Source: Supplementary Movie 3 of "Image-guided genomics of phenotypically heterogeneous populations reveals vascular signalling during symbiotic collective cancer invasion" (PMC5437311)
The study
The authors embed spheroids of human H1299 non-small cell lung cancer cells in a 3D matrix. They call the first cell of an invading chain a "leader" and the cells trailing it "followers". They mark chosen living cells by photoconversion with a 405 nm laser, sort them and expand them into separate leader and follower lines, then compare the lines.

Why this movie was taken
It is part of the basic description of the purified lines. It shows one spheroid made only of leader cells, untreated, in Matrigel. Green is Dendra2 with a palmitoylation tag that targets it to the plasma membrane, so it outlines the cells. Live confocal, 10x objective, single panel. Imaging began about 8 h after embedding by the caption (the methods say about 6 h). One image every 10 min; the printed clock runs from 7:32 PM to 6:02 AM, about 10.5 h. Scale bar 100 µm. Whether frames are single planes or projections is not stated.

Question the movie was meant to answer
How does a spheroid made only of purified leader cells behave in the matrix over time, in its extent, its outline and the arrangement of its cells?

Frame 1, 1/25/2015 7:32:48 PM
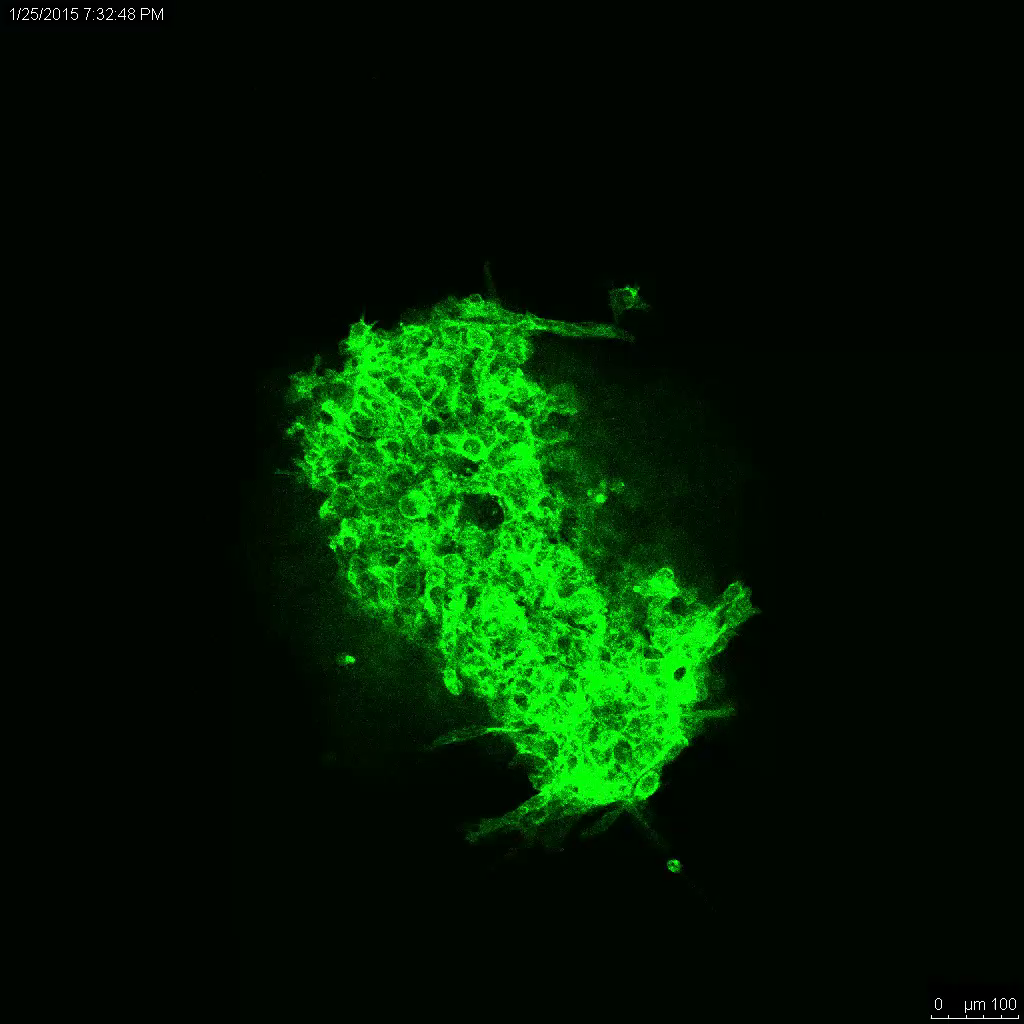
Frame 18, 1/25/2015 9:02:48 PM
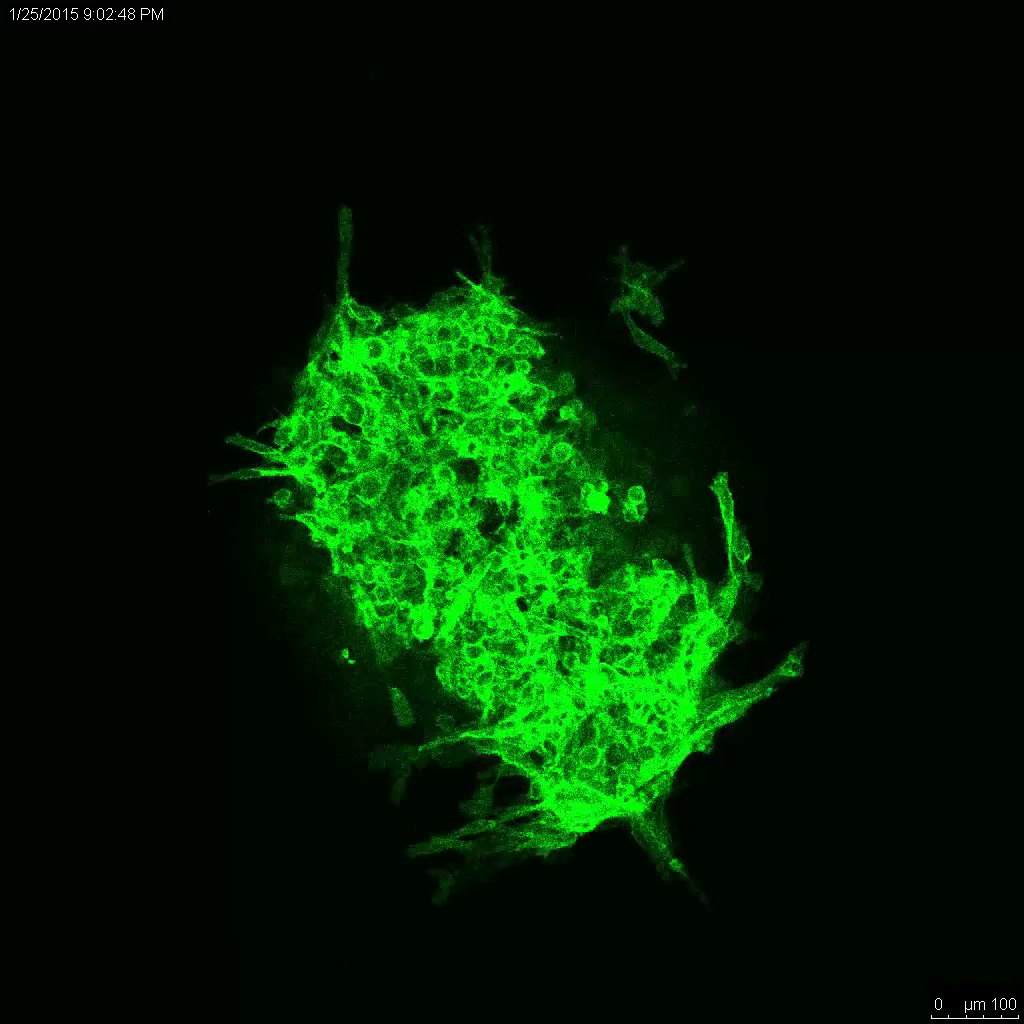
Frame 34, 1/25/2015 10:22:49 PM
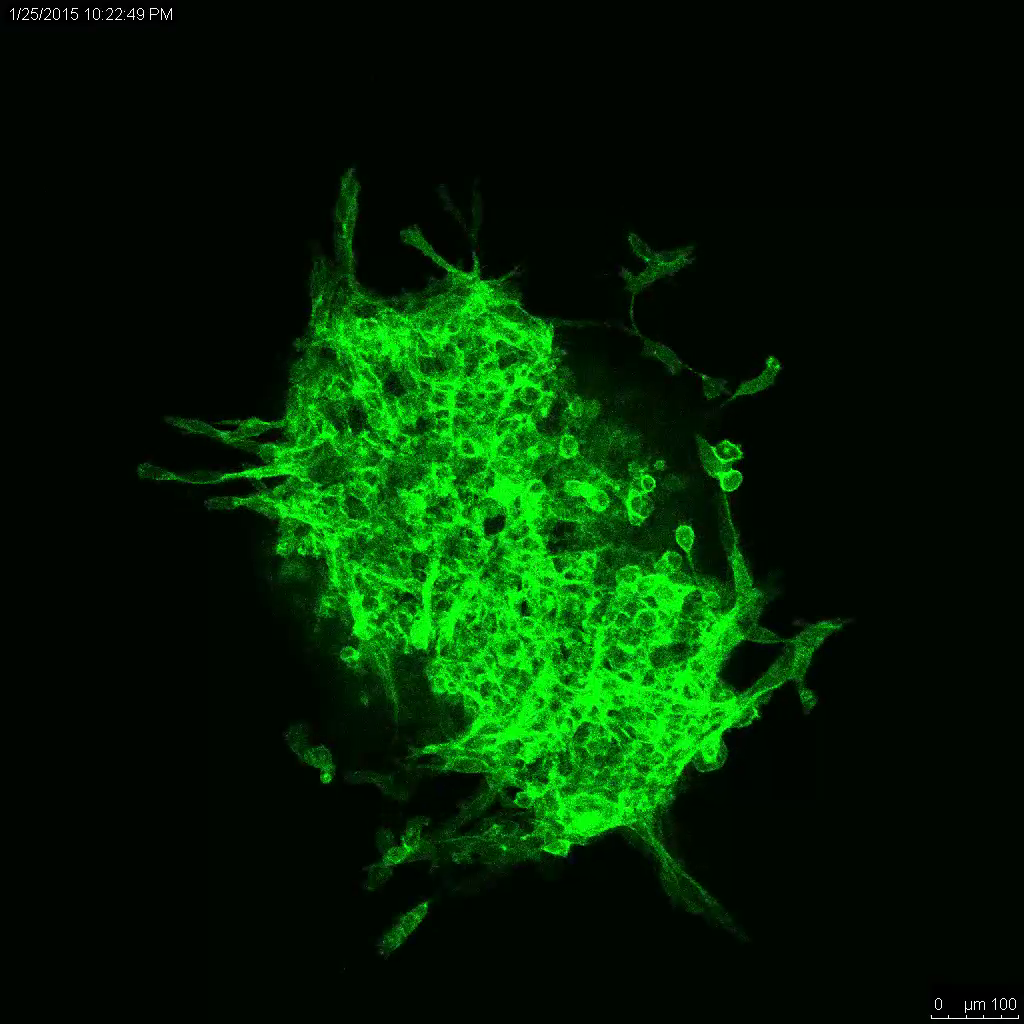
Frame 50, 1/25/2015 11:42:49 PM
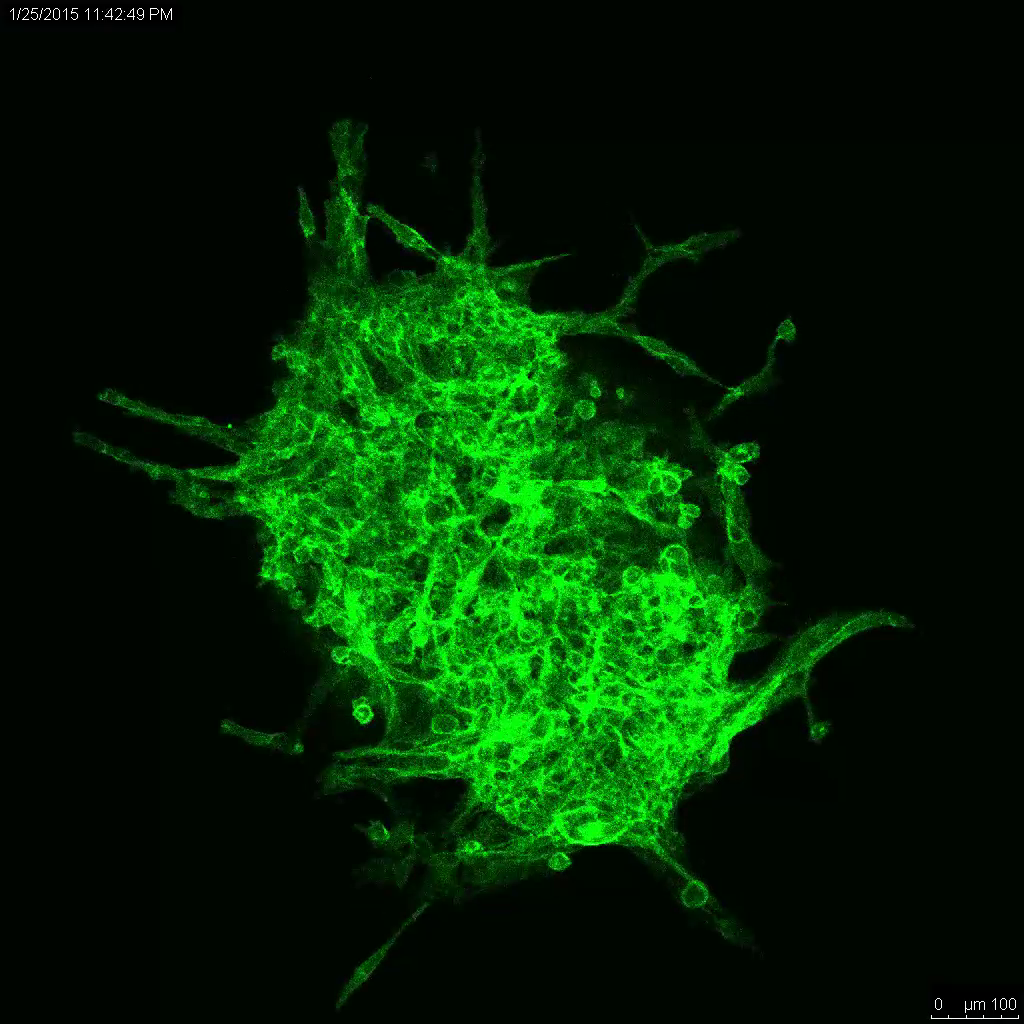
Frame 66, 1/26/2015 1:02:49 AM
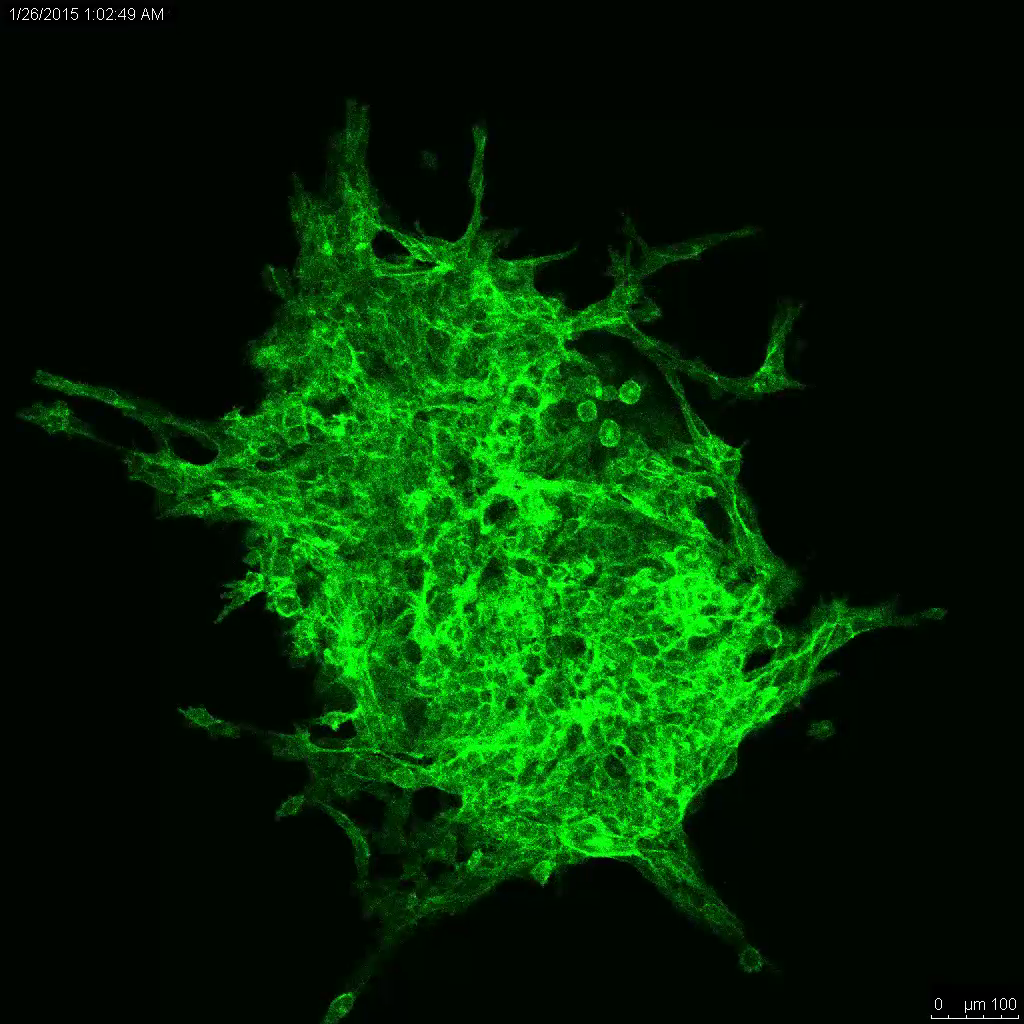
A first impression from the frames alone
Leader cells that lose contact with the mass are recaptured by processes sent out from it, so chains can form by reattachment. In the frames, an elongated cell loses its visible link by about 8:40 PM. A fine process from the mass reaches it by 10:22 PM and thickens into a bridge by 11:42 PM. This bridge thins to a tail at about 2:10 AM, and a second process coming from a different direction makes contact by 2:22 AM. That link becomes a multicellular base and holds to the end. The usual picture is that a leader pulls attached followers along. Here connection is also rebuilt from behind, twice, at the same separated cells. Inference: the processes may be guided by matrix tracks, by matrix strain or by a signal from the separated cells. Chance encounter is possible, and contact below the plane may never have been lost.

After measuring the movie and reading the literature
Stray leader cells are re-linked from the mass
In one lung-cancer spheroid made only of "leader" cells, 5 of 6 visible breaks between outlying cells and the mass were closed again within the imaged plane, but whether the mass follows old paths, aims at the lost cells or simply grows outward could not be told apart.

Two tests this finding needs are missing or unfavourable. No z-volumes exist here to show that contact was truly lost, and no test shows that processes aim at separated cells.

What is seen is clear. At the upper right, a bright tail joining a cell pair to the mass breaks between frames 10 and 14; its line drops from 69 to 8.7. A gap of up to 53 pixels (60 um) stays for about 100 minutes. A thin process then advances from the mass, reaches the pair at about 10:22-10:32 PM, and becomes a thick bridge by about 11:40 PM. Across this one spheroid, 5 of 6 visible breaks were rejoined and one dim object was never reached, counted by eye.

The claim of a second recapture at the same cells fails. When the flank process touched the chain at frame 80, the first tether was still visible as a thread, although near background in its profile. A flank arm had also touched the chain base earlier, in frames 62-66, and a third cell with its tail out of focus had touched the pair before the first process arrived. The separation may thus have been incomplete.

I asked whether rebuilt links follow the old ones. Three of four lie within about 4 pixels of the old line; the fourth is displaced. At the upper right the process stayed on the old line, 9-12 degrees from the nearest point of the separated cells, but those cells covered so wide an angle that most directions would have met them. Front advance toward separated objects shows no consistent bias, in a coarse test without a positive control. At the bottom left the outlying cell also stretches back, so recapture there is two-sided. Ordinary outgrowth of an expanding mass is the best account; path reuse remains possible. Leader spheroids do lay down fibronectin strands (Fig 5f), but none was imaged at these breaks.

The behaviour is not special to leaders. One parental H1299 pair was reached again after 2 of 2 losses, while another pair stayed apart. H1792 shows only a faint transient thread. The follower movie has no separations.

The paper already reports detached H1299 leaders returning and H1792 chains apparently re-attaching, and neural crest contacts are known to break and re-form. What is left as new is one leader-only spheroid in which links break and are remade, with timing. I score it low.

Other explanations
(1) Reuse of a path left by the departed cell, 0.25. FOR: 3 of 4 breaks within about 4 px of the old line; at upper right the process keeps to 0 degrees while the nearest point of the separated cells lay at -9 to -12 degrees at f28-32. AGAINST: 1 of 4 displaced; nearest point was +5 degrees at f24; the separated cells spanned about -55 to +25 degrees, so many directions would hit them; cells leave and return along one axis anyway. No matrix or fibronectin label here. Fig 5f shows fibronectin strands in leader spheroids, but in a fixed sample, not at these breaks.
(2) Contact never lost; hidden above or below, 0.2. FOR: blurred flank, third cell's tail leaving focus. AGAINST: line falls near background and refills with an advancing tip; same sequence in transmitted light. Needs z-volumes, unavailable.
(3) Attraction to separated cells, 0.05. No consistent bias in a check, but that test is coarse and lacks a positive control.
(4) Frame repeats, bleaching, saturation: rejected.

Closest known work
Nearest: PMC5437311 (source, opened): return of detached leaders in H1299 and apparent re-attachment of the chain in H1792. Same cells and same behaviour; differs in being mixed parental populations. Left as new: the same in a leader-only spheroid, with gap timing.
PMC3367809 (opened): neural crest chain contacts are "sustained, broken and re-established"; models track-following against contact guidance. Differs in tissue.
PMC9343607 (opened): cells enter microtracks made by 4T1 leader cells in collagen. Differs: no lost and rebuilt links.
PMC5991406 (opened): model of these lines; passages read describe no reattachment.
PMC10760762, PMC4499882: abstracts only.

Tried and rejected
Path reuse as the main explanation: lowered after the four-break test. My earlier "within 2 um" held only for late old-link frames f8-10; over f4-10 the old centroid drifts by about 4 px. Same test in Movie 1: failed, because the texture ridge gives scattered offsets even when the link is plainly visible, so not counted. Sector test for attraction: no consistent bias, no positive control. Automated fates of fragments: unreliable, so counts are by eye. Two recaptures of the upper-right cells: rejected. A first profile script returned nothing and was rerun. Searches for MYO10/fibronectin micropatterning and rebuilt links found no closer paper.

